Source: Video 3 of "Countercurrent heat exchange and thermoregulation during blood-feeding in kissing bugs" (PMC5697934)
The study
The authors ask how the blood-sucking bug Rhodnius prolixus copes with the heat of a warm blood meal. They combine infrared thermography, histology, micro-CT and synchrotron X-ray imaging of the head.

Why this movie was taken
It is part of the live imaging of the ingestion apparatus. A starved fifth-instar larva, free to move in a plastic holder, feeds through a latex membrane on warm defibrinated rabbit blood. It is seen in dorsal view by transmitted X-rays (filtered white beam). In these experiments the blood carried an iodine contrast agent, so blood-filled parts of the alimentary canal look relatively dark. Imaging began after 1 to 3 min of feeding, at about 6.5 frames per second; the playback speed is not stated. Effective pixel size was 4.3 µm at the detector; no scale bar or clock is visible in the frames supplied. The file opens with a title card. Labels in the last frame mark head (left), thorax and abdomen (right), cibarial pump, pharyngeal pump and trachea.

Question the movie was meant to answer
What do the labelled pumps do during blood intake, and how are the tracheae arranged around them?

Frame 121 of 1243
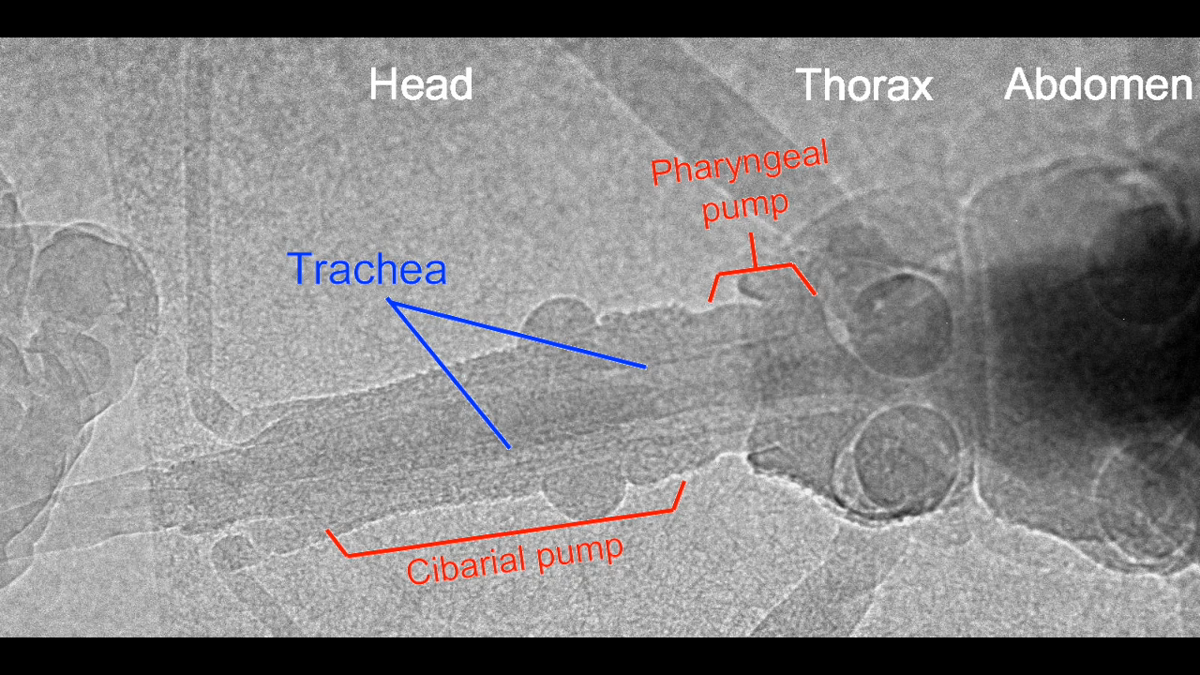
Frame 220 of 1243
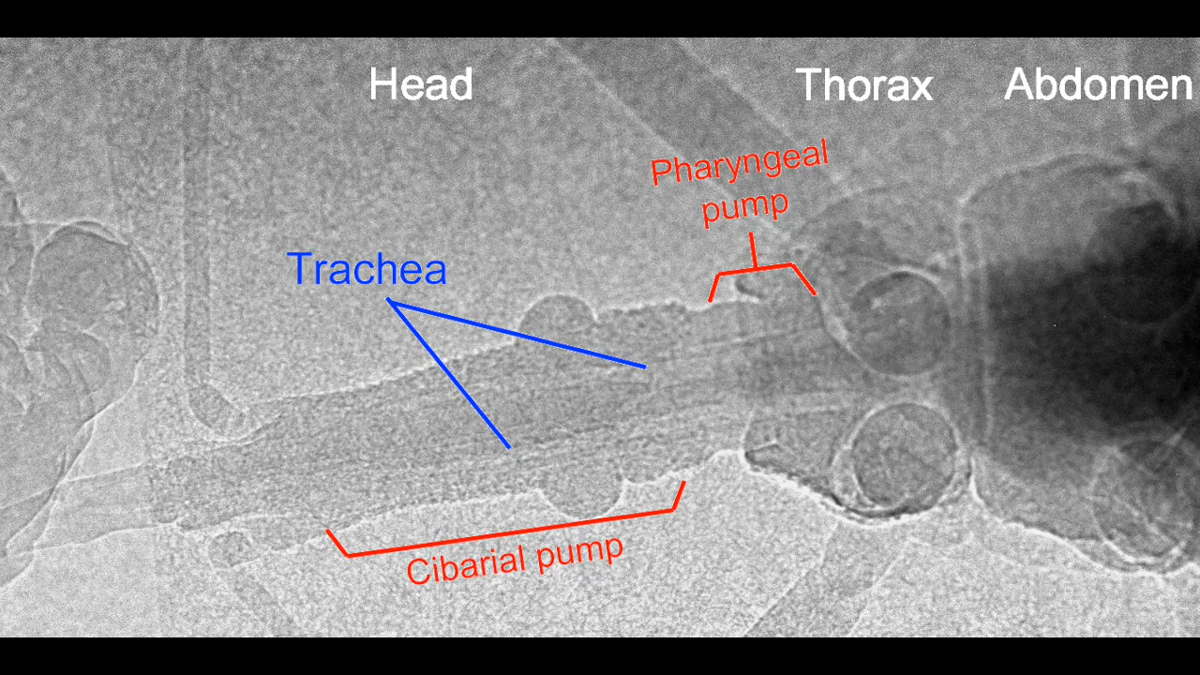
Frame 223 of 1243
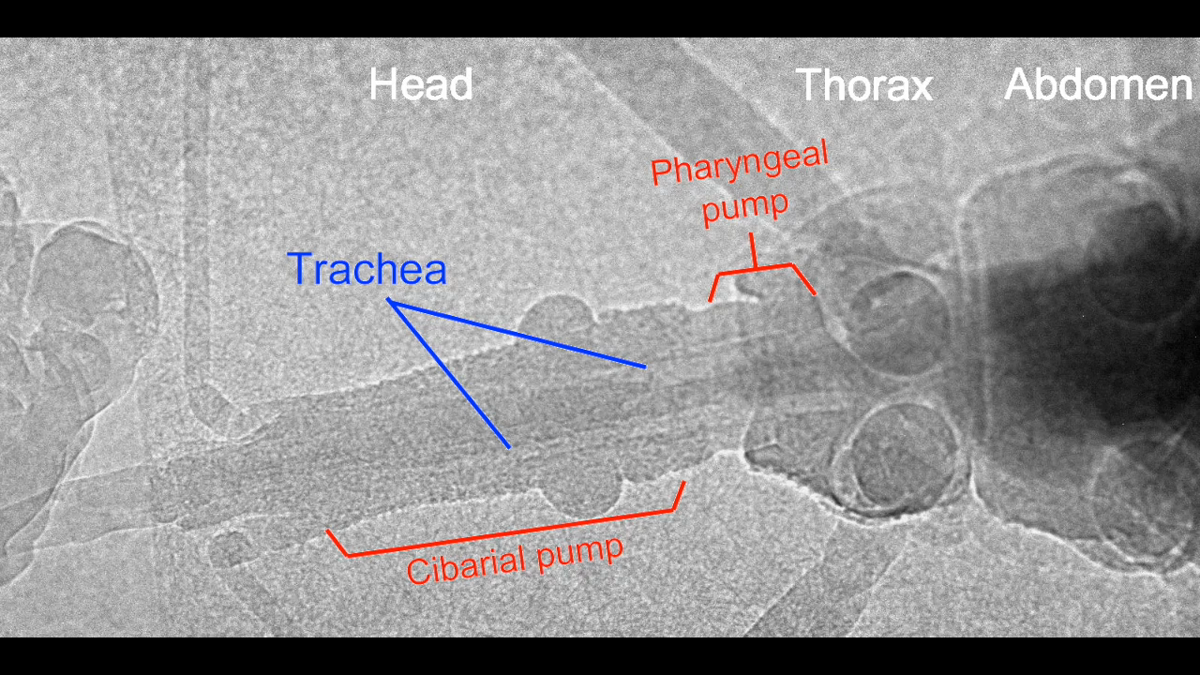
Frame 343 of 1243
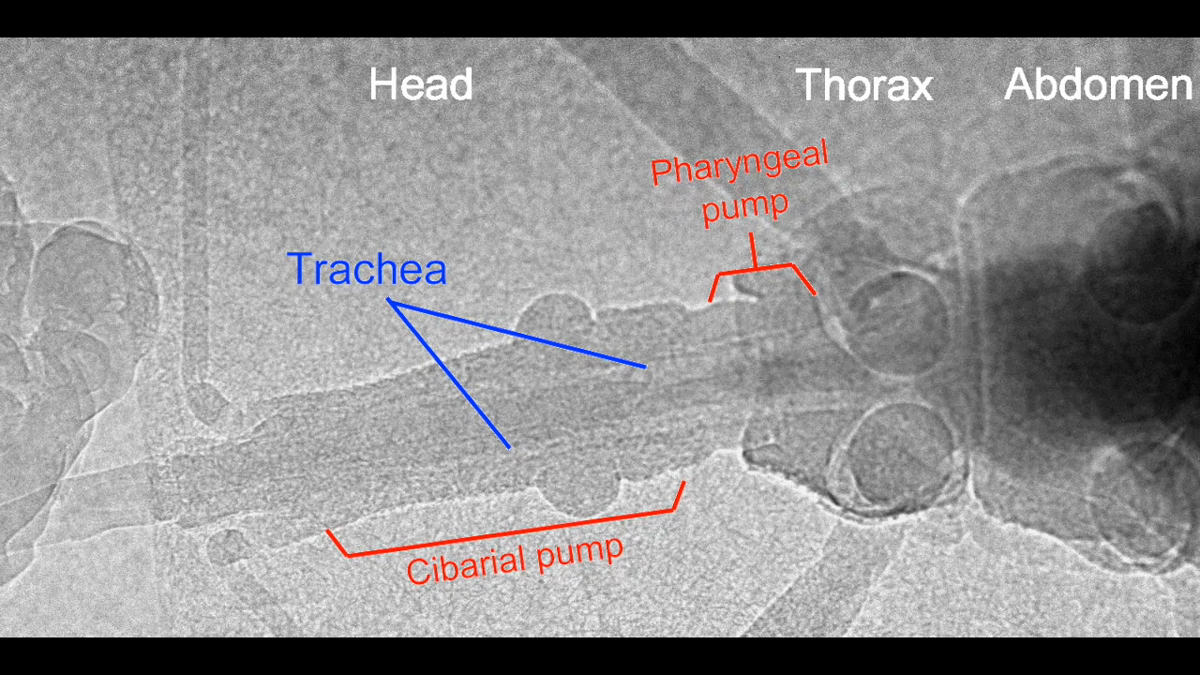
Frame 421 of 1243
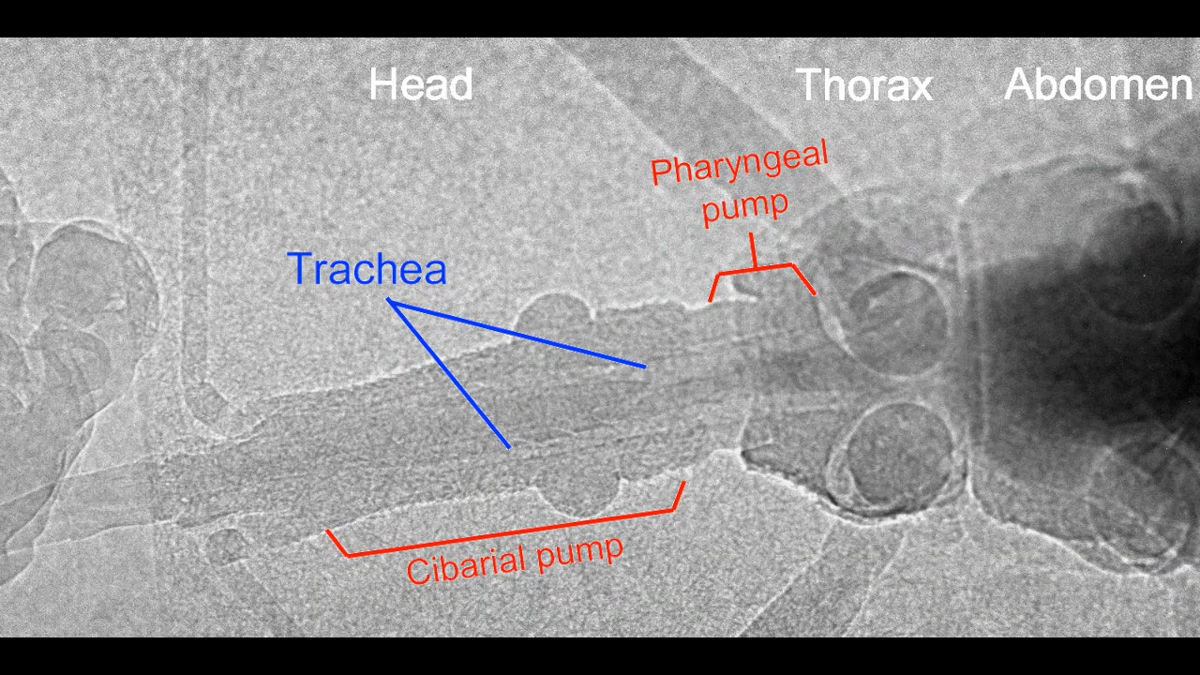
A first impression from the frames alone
The anterior midgut contracts rhythmically from front to back while the larva is still swallowing. Seen: about ten times, the neck end of the gut pales, then the flanks, then the dense core draws back about a second later, while the zone nearest the neck has already refilled. Leg bases and thorax outline hold nearly still over each event. Known: front-to-back waves are described in this bug's anterior midgut, becoming more frequent after a meal. Inferred: peristalsis clears the gut inlet during intake, so the midgut acts as a third pumping stage behind the two labelled pumps. The background does not mention it. Haemolymph pressure or body-wall muscles could contribute.

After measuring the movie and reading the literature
Gut squeezes blood backwards while bug still drinks
In one X-ray film of a kissing bug still pumping blood in through its head, the front of its blood-storage gut (the crop) shows a squeeze about every four seconds that travels backwards from the gut's inlet.

What could not be tested comes first. This is one larva, at most two; the field shows only the front of the crop; there is no resting control and no muscle recording. The one available test of a pumping role was negative.

A kissing bug fills its crop, the expandable front of the midgut, while two head pumps draw blood in. At the edge of this film the crop is seen moving by itself. After removing beam flicker, ten events appear. The inlet pales before the lower flank in 10 of 10, and the lower rear flank follows in 10 of 10. The core follows in 8 of 10, and all regions keep the order in 7 of 10. Each gut region exceeds random timing (p=0.002); leg base, thorax side and background do not. Intervals lengthen from 2.7 s to about 4 s if the film plays at 30 frames/s. Averages of six events show a ring moving tailward. Its ridge is clean in only five single events, and the outline narrows mostly 4-12%, with one pair of positions out of order. The body outline hardly moves.

The side-view movie is nine images looped. Seven show a tailward band, two do not, and all nine together are not significant (p=0.08). It is weak support.

The best explanation is peristalsis of the crop wall. The wall is not resolved, so muscle is inferred. The dorsal vessel drives fluid forward, and pump amplitude is not tied to the wave, which speak against the main rivals.

The larva is drinking: cibarial oscillation averages above background in 9 of 9 intervals, although it dips at the start. So peristalsis overlaps ingestion here. A third pumping stage does not follow. The wave leaves pump amplitude unchanged (p=0.72), and the inlet refills from the crop end, which fits relaxation or backflow as well as onward transport. Absorbance bookkeeping could not settle net flow. Emptying of the inlet each cycle would suit either clearing or mixing.

The source paper does not report it: Figure 6 plots only the two pumps and Figures 5 and 7 are static; the text and supplements add nothing. The nearest paper opened, PMC4405368, describes crop waves in this direction in this species and says they increase straight after a meal. Feeding also raises serotonin, which stimulates this muscle. What remains new is the wave at the inlet, timed during swallowing alongside the pump; unread older papers may hold it. It is a new instance of known behaviour.

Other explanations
1. Beam flicker or display scaling: <1%. Removed by normalisation; background shows no event-locked signal, p=0.49.
2. Body tilt, legs or body-wall movement: about 3%. Outline moves at most 0.1 px per event and leg base and thorax side are not event-locked, p=0.19 and 0.17. Movement purely along the beam is not measured.
3. Dorsal-vessel beats or haemolymph pressure indenting the gut: about 4%. The paper states the vessel moves haemolymph forward; this band runs backward.
4. Passive ripple from swallowed boluses: about 3%. Pump amplitude is not tied to the wave; but sampling at 6.5 images/s may alias the pump, and inlet and pump share some 1.6 Hz signal (coherence 0.57), so boluses do reach the inlet.
5. Local contraction of the crop's front rather than a complete wave along it: about 0.4, not separable because the field ends at x1200. Still gut contraction. PMC4405368 makes this distinction.

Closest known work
NEAREST: PMC4405368 (opened). R. prolixus; anterior-posterior peristaltic waves of the crop seen through the cuticle; states that wave number increases immediately after ingestion, citing Maddrell 1964. Same: species, organ, direction. Differs: counted around treatments or from 15 min after feeding, at abdominal segments IV-V, for diuresis. LEFT AS NEW: waves at the crop inlet, timed inside a meal, with the cibarial pump in the same film.
PMC4436800 (opened): serotonin rises within 5 min of feeding and stimulates oesophagus and anterior-midgut contraction; makes the finding expected; no imaging of the gut in a feeding bug in the passages read.
PMC2653937 (opened): back-pressure of clotting blood in the midgut affects intake in Triatoma brasiliensis; no peristalsis in the passages read.
PMC5861067, PMC4604556 (search results only): X-ray of mosquito head pumps.
Nine searches in all gave nothing closer. Maddrell 1964, Orchard 2006 and Te Brugge 2009 were not read and may describe contractions during feeding.

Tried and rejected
Raw grey-level traces (beam flicker). Registration jumps near frames 260 and 330, which differ between regions and are tracking jumps. Width at x980 and x1000, too noisy. Single-event ridge fit as proof: 5/10 clean, and random epochs reach rho 0.84 at the 95th percentile. Upper flank near x1010-1070 as a timing mark: two of ten lags at +48 and -54 frames. Total-absorbance bookkeeping for net transport: inconclusive; summed signal still fluctuated (SD 2029), much of it in the dark core. Wave dependence of pump amplitude: none found (p=0.72), although the pump itself is detected by the same measure. Speed in micrometres: movie rescaling unknown.

